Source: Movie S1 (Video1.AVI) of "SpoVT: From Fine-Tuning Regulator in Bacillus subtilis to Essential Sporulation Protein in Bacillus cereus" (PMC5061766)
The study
The authors ask what SpoVT, a conserved regulator of gene expression during spore formation, does in Bacillus cereus. They compare the wild type with a strain lacking spoVT, using time-lapse microscopy of single cells and RNA sequencing.

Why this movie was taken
It is the wild-type reference for the same film of the spoVT deletion strain. The cells are B. cereus ATCC 14579, with spoVT intact, carrying gfp under the promoter of the sporulation gene spoVAA (PspoVA-gfp), integrated in the chromosome. GFP therefore reports activity of this promoter. Cells grow and sporulate on an agarose slide. Left panel: transmitted light (60x phase-contrast objective). Right panel: GFP fluorescence of the same field, in grey levels. The clock at top left runs from 00:00 to 34:00 (hours:minutes); 137 frames, so about 15 min apart if evenly spaced. No scale bar is visible in the frames seen.

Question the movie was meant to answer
In wild-type cells, when and where does the spoVA promoter become active, how much does the signal vary between cells, and what happens to the cells over time?

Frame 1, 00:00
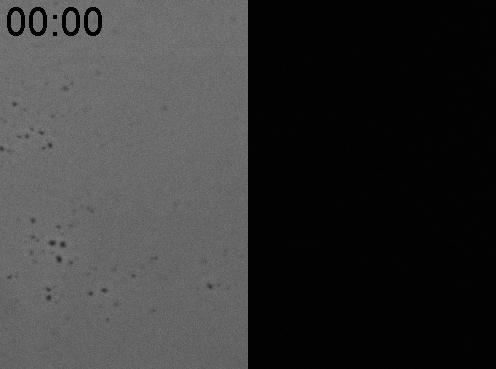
Bacillus cereus grows as rods, often in chains, until nutrients run short and some cells commit to sporulation. From work mainly in B. subtilis, Spo0A triggers an asymmetric division, and the larger mother cell then engulfs the smaller forespore. Sigma factors switch on in turn in the two compartments, and after engulfment σG drives late forespore genes. These include spoVA, whose membrane proteins carry dipicolinic acid into the forespore as its core dehydrates and turns phase-bright, and spoVT, whose product tunes other σG-dependent genes. The mother cell finally lyses and frees the spore. With SpoVT intact, these cells should show the normal timing, compartment and cell-to-cell spread of PspoVA activity, against which the deletion strain can be judged; because GFP is stable, its signal can outlast transcription.

At the start, the promoter gives no detectable GFP, as expected before any forespore exists. No rods, chains, septa or phase-bright spores can be made out either. The scattered small dark specks lack a clear rod shape, so they may be debris, or conceivably out-of-focus cells. The field is therefore at or before the earliest stage of growth, and the dark fluorescence panel says little about silence in individual cells until a population appears.

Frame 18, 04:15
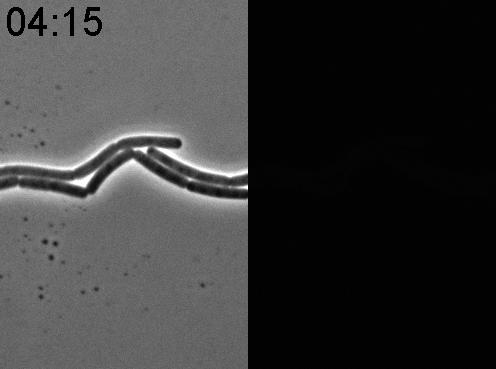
Vegetative growth dominates this interval. A chain of phase-dark rods enters from outside the field by 01:00, a second strand runs alongside it by 02:00, and both span the field by 02:45. Cells beyond the view are probably elongating and dividing too, pushing the strands forward because daughters stay joined after division.

That growth then loads the chains along their length. By 03:00 one strand has come apart at a cell junction, and its freed end bends away and later slides past its former neighbour. By 04:15 the other strand has folded sharply at its junctions while the rods bend only gently, as expected if septal links are the weak, flexible points.

PspoVA shows no clear activation: the barely visible glow follows whole rods, so it is probably autofluorescence or basal expression. No forespores or phase-bright spores are visible, consistent with cells not yet at the σG stage. The specks have not grown, so debris now fits them better than cells.

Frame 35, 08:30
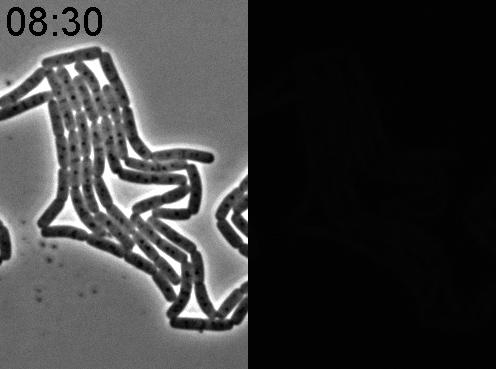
Growth continues but is slowing, and the cells appear to be shifting toward the stationary phase that precedes sporulation. The chains keep elongating and fold into a zigzag at their junctions by 05:00. The folds are then pressed into a bundle of parallel strands by 07:00, as still-linked daughters push against neighbours and probably against drag from the agarose. The rod at the free tip of the broken strand shows the slowdown: it roughly doubles in length between 04:45 and 06:45, but its descendants together lengthen by only about a quarter from then to 08:30. Many rods are now shorter than at 04:15, so division is probably outpacing elongation as nutrients run down.

Dark granules become distinct inside the rods from about 05:45, and by 08:30 most cells hold several along their length. These are probably polyhydroxybutyrate, a carbon store that Bacillus species build up before sporulating, though phase contrast cannot identify them. Their number and spacing argue against forespores, which form singly near one pole.

PspoVA remains silent: the rods' faint glow rises only marginally and no compartment stands out, consistent with σG not yet being active.

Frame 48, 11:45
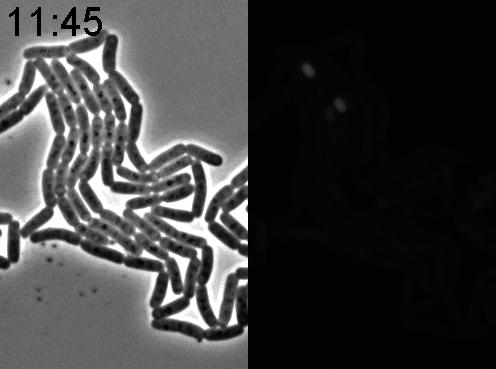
The first cells have switched on PspoVA: no clear spot stands out at 10:45, two faint ones appear at 11:00, and by 11:45 both are much brighter and a third, weaker one beside them has become distinct. Each signal is a compact oval near one end of a rod in the upper bundle, while the rest of that cell stays dark. This is the pattern expected of a forespore in which σG has become active. GFP must fold and mature before it shines, so transcription probably began somewhat earlier. Polar septation and engulfment presumably came earlier still, but phase contrast does not resolve them here, and no forespore is phase-bright yet.

Most cells remain silent, so onset is already asynchronous. The three active cells lie close together, perhaps because of shared ancestry or local nutrient depletion; the first trace of a signal in the lower part of the colony at 11:45 suggests activation will not stay confined to them.

Division and slight elongation kept bending the outer chains until about 10:00; the colony then nearly stopped moving, so PspoVA activation follows growth arrest.

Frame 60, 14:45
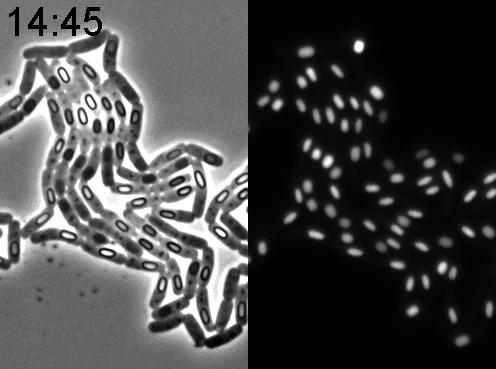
Nearly the whole colony now switches on PspoVA, and the forespores mature soon afterwards. From 12:00, faint new signals appear in cells far from the first three, so activation is scattered rather than a wave spreading outward. It comes as a burst: about nine in ten of the forespores that could be followed turn on between 12:00 and 13:30. By 14:45 most cells carry one GFP-bright forespore beside a dark mother-cell compartment, while a few rods at the rim remain silent.

Each forespore follows a similar sequence. In the earliest cells, GFP appears first, the compartment turns phase-dark by 12:45, and the spore is turning phase-bright by 13:15 to 13:30, a little over two hours after its signal appeared. Later forespores are catching up at different stages; about a quarter are phase-bright by 14:45. The GFP oval narrows as the core brightens, consistent with dipicolinic acid uptake, water loss and core shrinkage. Some signals peak just beforehand and then dim, probably because GFP fluoresces less in a more acidic core, an explanation also offered for dimmer GFP in phase-bright B. subtilis spores [PMC2994887], so dimming need not mean promoter shut-off.

Mother cells around the earliest spores look pale, perhaps through early loss of contents, but no spore is clearly free.

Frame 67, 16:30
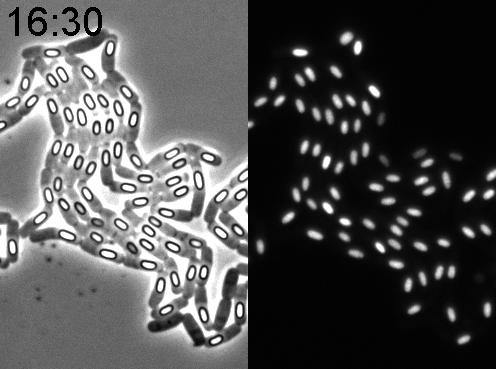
Most forespores now complete core maturation, so a population that switched on PspoVA at different times converges on one state: by 16:30 nearly every cell holds a phase-bright spore. The optical switch is fast. Forespores still phase-dark at 15:00 to 15:30 turn grey and then bright, usually within 30 to 75 minutes, while their GFP ovals narrow, which supports dipicolinic acid uptake and water loss as the cause.

Signal strength falls into two classes. Four successive forespores along the outer right-hand chain peak at little more than a third of the level of most others, yet they brighten no later after GFP onset (2 to 2.5 hours). A low reporter level therefore does not prevent or slow maturation; perhaps modest SpoVA transport capacity is enough, or the reporter does not track the cell's own spoVA expression.

Commitment is still not complete. One silent rim rod lights up at one pole from 15:00 and is bright by 16:30, but has no phase-bright spore yet. Of the few other dark rods at the lower end, one begins to glow faintly from about 16:00; the rest show no clear GFP.

Mother cells grow paler and their granules fade, probably as reserves are consumed or contents lost, but they still enclose their spores.

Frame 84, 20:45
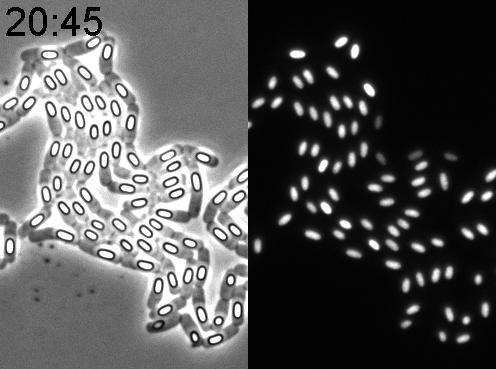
The last holdouts now sporulate, so their earlier silence was a delay rather than a failure to commit. The rim rod that lit up late has a phase-bright spore by 17:15. In the four dark rods at the lower end of the colony, PspoVA comes on one after another, from the one already faint at 16:00 to 16:15 to the last at about 17:30. Their forespores turn bright from about 18:30 onward, and the last is still slightly grey at 20:45. Each takes roughly two and a half to three and a half hours or more from first GFP to brightness, at or slightly above the usual two to three. Timing therefore varies mainly in when a cell enters the programme, less in how fast its forespore matures.

These late mother cells also pale as their spores mature. Some late spores look shorter and rounder, perhaps because little material was left, or because they are tilted.

In spores already mature, strong and weak GFP signals keep their ranking, probably because the protein persists in a nearly inactive core. Mother cells still hold their spores; none is clearly free.

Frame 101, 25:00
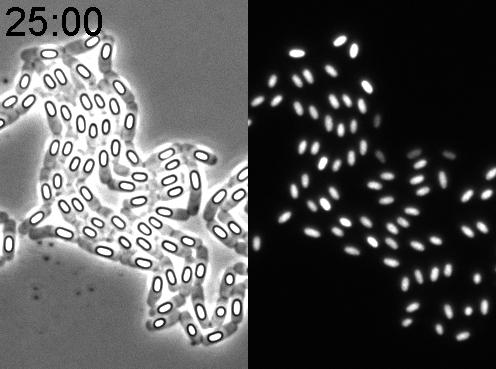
Sporulation is essentially complete, and the colony settles into waiting for mother-cell lysis. The last slightly grey forespore, at the lower end, becomes fully phase-bright between about 21:15 and 22:15, so every cell that can be followed in view now carries one bright spore.

GFP levels barely change over four hours, and the four dim spores along the outer edge stay nearly three-fold weaker than most others. This steadiness fits stable GFP held in dehydrated, nearly inactive cores, so it says little about current PspoVA activity. The difference in signal was fixed during the earlier burst of expression.

Small movements hint that some mother cells are loosening. The rounded late spore jumps slightly toward the grey body of its mother cell between 24:00 and 24:15, and one spore in the upper bundle turns and moves closer to the next between 24:15 and 25:00. Probably their weakened envelopes no longer hold them firmly, although pushing from adjoining cells is possible. Grey remnants still surround many spores, and no clear release is visible.

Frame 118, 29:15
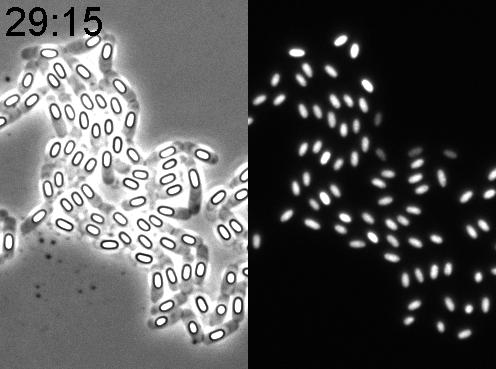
Mother cells are now lysing, the step that frees mature spores, and they do so one by one. Along the colony's lower-left edge, the grey bodies beside several spores disappear, mostly between about 25:15 and 26:30. By 29:15 those spores lie in bright surroundings with no visible cell outline, and one has turned to lie almost along the edge. Near the lower end, another spore tilts and loses most of its grey sheath abruptly between 27:00 and 27:15, and a pair in the neighbouring cluster is similarly cleared between about 25:15 and 27:15. In the interior, a spore at a sharp bend of the chain swings loose by 27:45. Autolysins probably degrade the mother-cell wall, as known in B. subtilis, though thin envelopes could persist unseen.

Freed spores barely disperse, probably because agarose and cell remnants confine them. Many rim mother cells, including several late sporulators, remain grey, so lysis is strongly asynchronous, as PspoVA onset was.

GFP stays inside the spores, with weak and strong ones keeping their ranking, and every spore remains phase-bright: lysis leaves the cores intact, and none has germinated.

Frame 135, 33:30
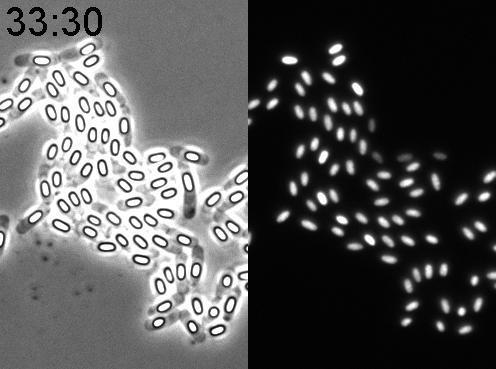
Mother-cell lysis continues, still cell by cell, and reaches parts of the colony that were intact at 29:15. In the colony's interior, a spore loses the long grey body attached to it by 30:45, another cell near the inner bend is cleared between 32:00 and 32:15, and one in the upper-left bundle follows between 32:30 and 33:00. At the upper rim, the mother cell disappears first, by 31:15; its spore, left loosely held, then swings round between 31:45 and 32:00 to lie alongside its neighbour. The delay suggests that a remaining link or remnant gave way only later. Near the lower end several cells give way almost together between 32:45 and 33:00: one spore tilts free, and a bottom-edge spore pulls away and loses its grey body by 33:15. Such coupling would fit tension passing along still-linked cells.

Several rim cells still enclose their spores, some more than 15 hours after these turned bright, so lysis timing varies more than core maturation did.

GFP stays confined to the spores, and the dim group remains nearly three-fold weaker than most others. All spores remain phase-bright, with no germination or renewed growth, consistent with dormancy.

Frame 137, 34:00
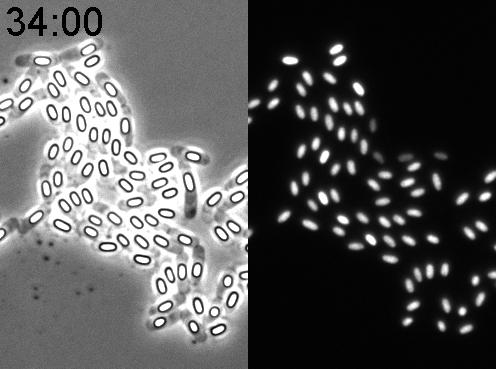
Mother-cell lysis is still under way when the film ends, and two more cells give way. In the lower cluster, a spore loses the dark grey body below it between 33:30 and 33:45, tilting and shifting slightly. At the colony's far-left edge, a spore-bearing cell swings round abruptly between 33:45 and 34:00 to lie roughly in line with its neighbour, and the grey bodies between their spores now look paler and crumpled. Probably a weakened wall failed and lost turgor, although pulling by cells outside the view could also explain the swing.

Several rim mother cells remain grey and intact, so the wild type's last step is incomplete at 34 h. GFP stays in phase-bright spores, four of them nearly three-fold dimmer than most others, and none germinates. Overall, PspoVA came on in single forespores between about 11:00 and 17:30, but in about nine cells in ten within the 90 minutes from 12:00. Maturation followed mostly in two to three and a half hours, no later in the dim spores, and release was far more variable.

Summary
Sporulation turns a starving Bacillus cereus rod into a mother cell that builds, protects and finally releases one dormant spore. Chains entered the field by 01:00, grew, broke or folded at their junctions, and packed into a bundle. Growth slowed from about 06:45 and nearly stopped by 10:00, while the rods filled with granules, probably carbon reserves. PspoVA-driven GFP first appeared at 11:00 in single compartments near one pole, as expected for forespores with active σG. About nine in ten followed between 12:00 and 13:30, and the last at about 17:30. Forespores mostly turned phase-bright two to three and a half hours after their GFP appeared (median about 2.5), fitting dipicolinic acid uptake and core dehydration. The first did so at about 13:15, nearly all by 16:30 and the last by about 22:15, while mother cells paled. Mother cells then lysed one by one, clearly from about 25:15 onward; some remained intact at 34:00. The spores kept their GFP and stayed phase-bright, with no germination.

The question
The movie answers clearly when and where PspoVA becomes active, and what becomes of the cells. At 11:45 three polar compartments shine clearly; at 16:30 nearly every cell has one GFP-positive, phase-bright spore, and mother cells show no clear signal. Onset spans about six and a half hours, but most of it is a 90-minute burst with a few late stragglers. Signal strength varies less than it first seems: most mature spores differ little in peak brightness, whereas four are nearly three-fold dimmer, and this difference persists to 34:00. The variation is answered only partly: the brightest spores are clipped on display, only one field is seen, and stable GFP hides promoter shut-off. GFP maturation makes onset times slightly late. This film alone cannot show what SpoVT contributes. In the companion film of the deletion strain, also one field, GFP appears no later, yet the first forespores brighten only at about 15:30 to 16:00, many never do, and GFP later fills many whole cells. Prompt maturation and GFP kept inside the spore are therefore the wild-type features to compare.

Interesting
1. The four dim spores lie in successive cells at the free end of the outer right-hand chain, and all four cells descend from the single rod at that tip at 04:45; the next cell up the chain made a bright spore. Low expression was therefore probably inherited over two divisions, for example through a changed reporter copy number; rim conditions seem less likely because nearby rim spores are bright. The shared ancestry is clear, the cause a guess. A second, constitutive reporter and copy-number PCR would test it.

2. Late sporulators at the lower end made some short or round-looking spores. Exhausted reserves could limit spore size, but an upright spore would look the same. Confidence is low. Z-stacks would settle shape; granule staining or refeeding would test reserves.

3. Interior mother cells are largely cleared by 34:00, whereas most visible remnants sit at the rim. Close neighbours might share lytic enzymes, or interior cells may simply have sporulated earlier. Confidence is moderate to low, as halos in the bundle can hide remnants. Membrane dyes, and autolysin mutants mixed with wild type, would distinguish these.

